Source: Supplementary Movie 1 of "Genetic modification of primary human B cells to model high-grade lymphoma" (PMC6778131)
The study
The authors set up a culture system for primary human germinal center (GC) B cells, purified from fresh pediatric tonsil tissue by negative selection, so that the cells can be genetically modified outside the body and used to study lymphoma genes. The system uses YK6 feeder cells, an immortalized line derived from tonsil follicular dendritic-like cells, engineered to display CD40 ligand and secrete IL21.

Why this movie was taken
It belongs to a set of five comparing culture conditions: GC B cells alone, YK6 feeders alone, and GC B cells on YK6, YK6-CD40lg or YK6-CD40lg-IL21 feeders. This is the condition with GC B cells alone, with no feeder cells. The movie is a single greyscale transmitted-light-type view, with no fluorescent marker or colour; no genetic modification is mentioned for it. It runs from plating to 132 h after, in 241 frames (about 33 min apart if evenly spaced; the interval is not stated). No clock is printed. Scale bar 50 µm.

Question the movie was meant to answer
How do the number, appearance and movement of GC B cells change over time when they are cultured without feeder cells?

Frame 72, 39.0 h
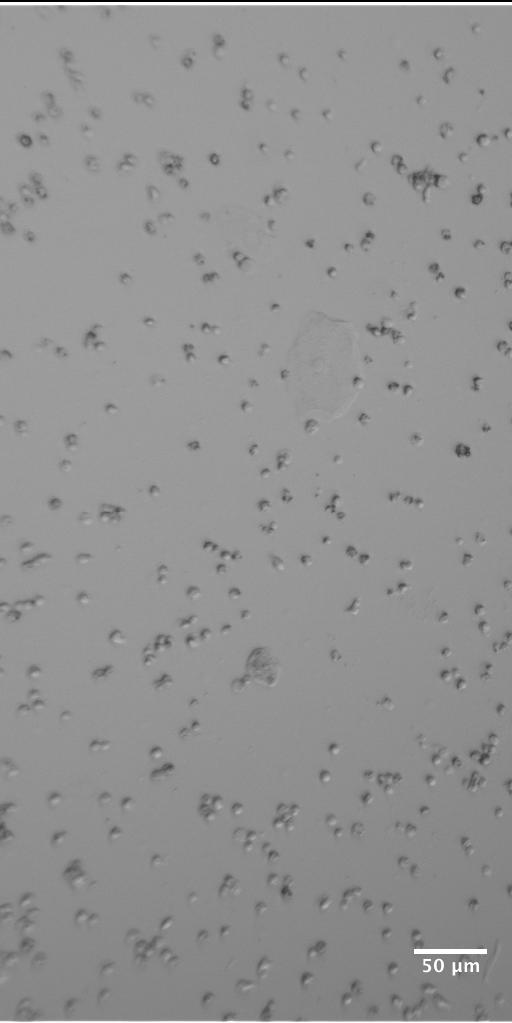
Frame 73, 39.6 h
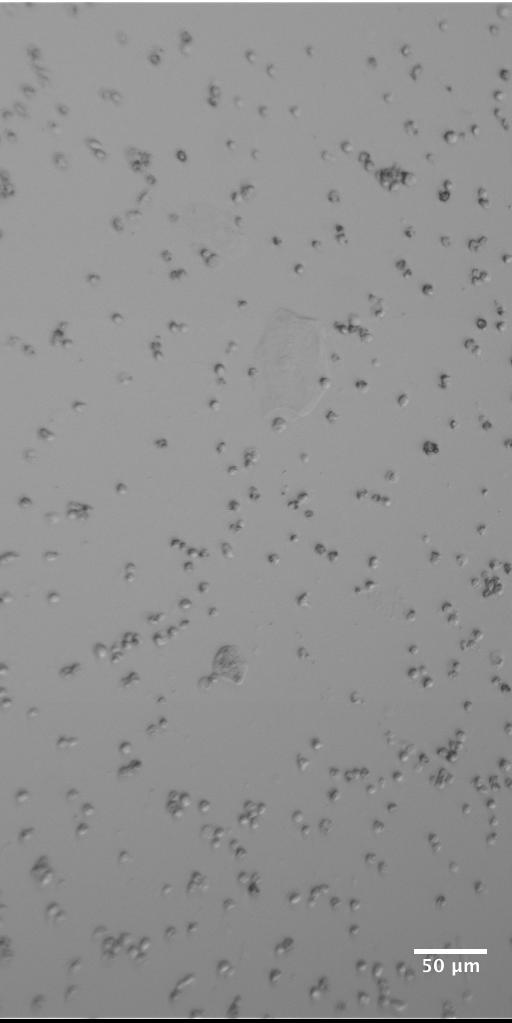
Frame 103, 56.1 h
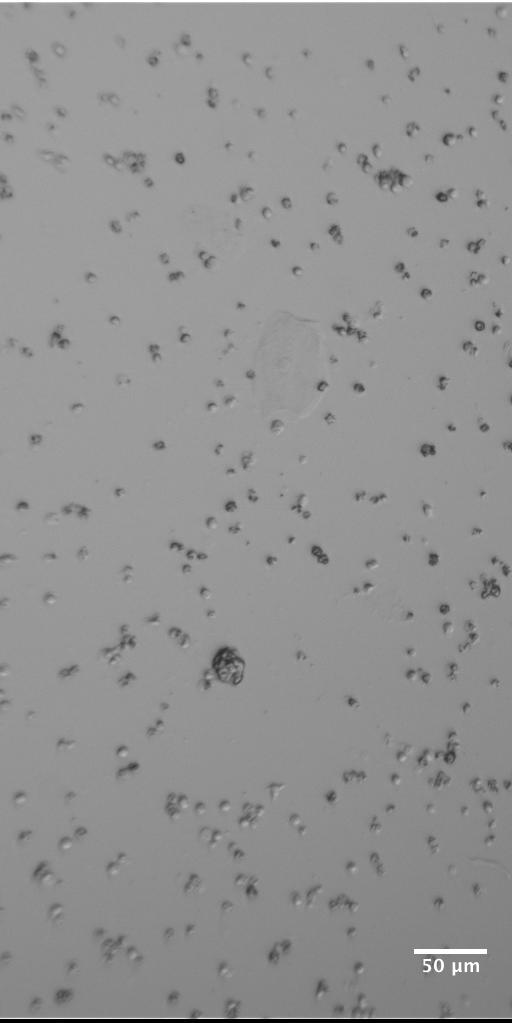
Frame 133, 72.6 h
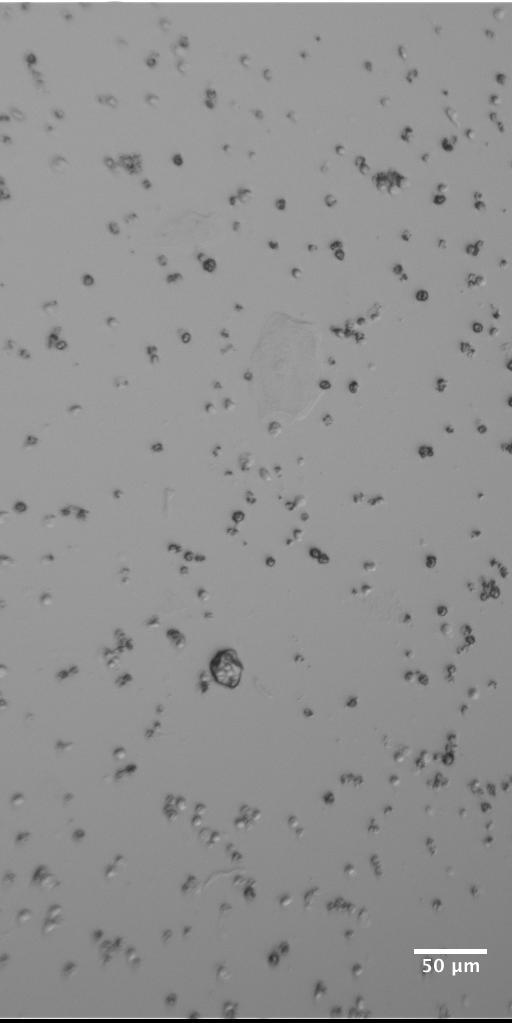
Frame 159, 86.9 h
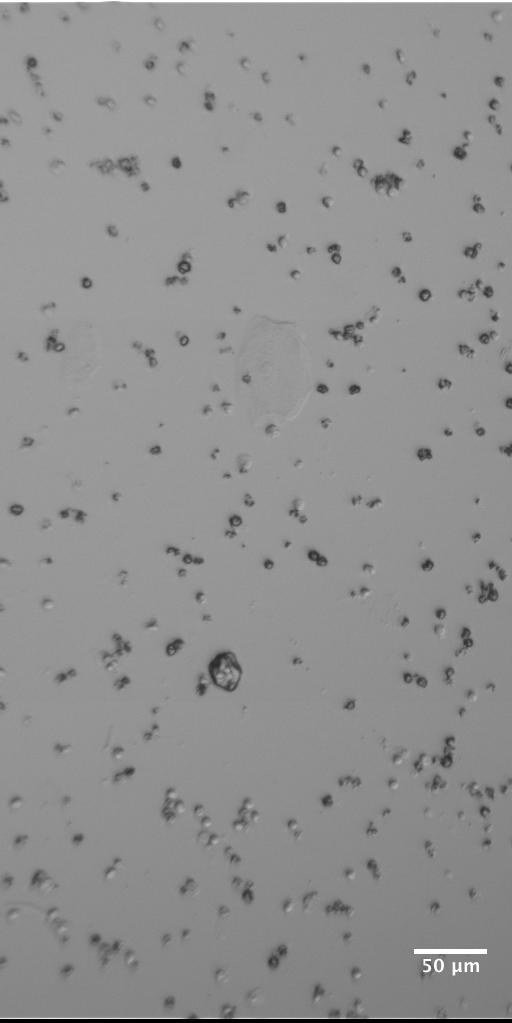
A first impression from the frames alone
Very thin, bending, travelling filaments: lymphocyte, fragment or microbe?. The sheets show fine curved or straight lines at several places from about 64 to 82 h, with two separate ones at 71.5-72.6 h. The notes follow one about 30 µm long that bent, turned and moved a net distance of about 180 µm while neighbours stayed put. It is much thinner than the B cells. Options are a stretched lymphocyte or uropod, a motile anucleate fragment, a fibre dragged by a cell, or a filamentous bacterium carried from tonsil, since tonsils harbour bacteria and some antibiotics block septation and produce filaments. No overgrowth is seen, which argues against an uninhibited contaminant.

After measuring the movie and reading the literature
Loose thin threads drift through a B-cell dish
Three measured thin, bendable threads, about 20 to 32 µm long, tumble and drift the same way across one dish of tonsil B cells; the jostling of the best-followed thread suits lifeless debris, but what drives the drift is not known.

First, what speaks against the simple reading. If slow flow carried the threads, loose cells should share it. They do not: in frames 108-145 their mean sideways motion is 0.02 ± 0.61 µm per frame, and planted data show that even a quarter of cells drifting at the long thread's speed would have been noticed. Nor will thermal motion alone do: a driftless walk with the long thread's steps reaches its net distance with P=0.0007. The leftward bias is therefore real for that thread and its cause is untested.

What is seen is secure. At least four thin filaments cross this one feeder-free dish, and three were measured: about 32, 23 and 20 µm long, moving net 286, 220 and 205 µm, all leftward within about 8°. The first reader was right that they exist, bend and travel. The long one probably has a longer history: a filament like it enters at the right edge at about 14 h and lingers in the lower-right corner, with almost no net travel before frame 94. That the two are one object is inferred across faint stretches.

Is it alive? For the long thread, the evidence leans to no. Its length stays at 32 ± 2 µm over 25 clean frames without a rising trend, and most early values are 28-33 µm, with a few outliers. With drift removed, it steps 14 µm along and 8 µm across its axis and turns by a median of 28°, close to what a free rod of that length should do by heat alone. That estimate has adjustable inputs and is only a consistency check. Its steps show mild persistence, and for frames 103-107 it almost stood still, so sticking must be added. The other two threads are too briefly tracked to test this. A thin flat sheet that comes loose near frame 132 also leaves leftward and downward, which hints that thin light objects share a bias that cells do not; that is one object.

Identity is open. A squame-like flat cell makes tonsil-surface debris plausible; a dead or static microbial filament is possible, since penicillin and streptomycin were present. A crawling anucleate fragment or a gliding microbe is less likely but not excluded. The four feeder movies cannot test recurrence. Fig. 1, Supplementary Fig. 1 and keyword searches of the text, supplement, review file and Reporting Summary show nothing on such threads. The nearest paper opened reports other tonsil-derived contamination. Probably debris; stains and fast imaging would decide.

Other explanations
1. Filamentous bacterium or hypha. Dead or static: about 30% as an identity, compatible with passive motion. Growing: <5% (F1 length flat; no overgrowth seen). Actively gliding: about 10%; the leftward bias without matching cell drift is for it; the tumbling and random-size steps are against it; 33 min sampling cannot see fast motion.
2. Motile anucleate fragment: about 12%. For: smooth, no visible nucleus, biased motion, mild persistence. Against: two-way axial steps, tumbling, constant F1 length for tens of hours.
3. Stretched lymphocyte or uropod: about 4%. No cell body in clean views; F1 enters already filamentous. F2 and F3 origins were not traced.
4. Fibre dragged by a cell: about 3%. Cells touch F1 in some frames (139, 143) but not in most.
5. Squame edge-on: about 5%. No face view seen.
6. Image artefact: <1%; visible in raw frames.
Tests that could not be run: staining, 16S or Gram, faster imaging, a second feeder-free movie. Identity and motion percentages overlap and are judgements.

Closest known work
Nearest opened: PMC7496648 (passages read), tonsil-derived adenovirus and a tap-water Brevibacillus in primary cultures. Same: tonsil tissue as a source of culture contaminants. Differs: no travelling filaments in the passages read. Left as new: only the description of threads of constant length in one feeder-free tonsil B-cell movie, with identity unknown.
PMC4367913 (passages read): cefotaxime makes E. coli form filaments. Same: the antibiotic-filament idea. Differs: pure bacterial culture with changing morphology.
Openings only, not opened: PMC7603027 (motile 'black dot' Ralstonia); PMC5206284 (moving lamellipodial fragments); PMC8076158 (translation and rotation of small anisotropic colloids in bright field); PMC3035221 (Leptotrichia buccalis, large non-motile oral rods).

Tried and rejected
Shared uniform flow: no support from whole-image cross-correlation or from loose-cell linking, and planted drift shows the linker was sensitive enough at its default setting, so the claim was narrowed. Driftless thermal motion: rejected for F1. An elongated-object detector found filaments here but also clumps and the squame edge, and was swamped elsewhere. A check failed on import; a check's first scale was wrong and corrected; a check returned nothing and was redone as a check. F3 along/across steps (4) and turns (1) are too few to use.

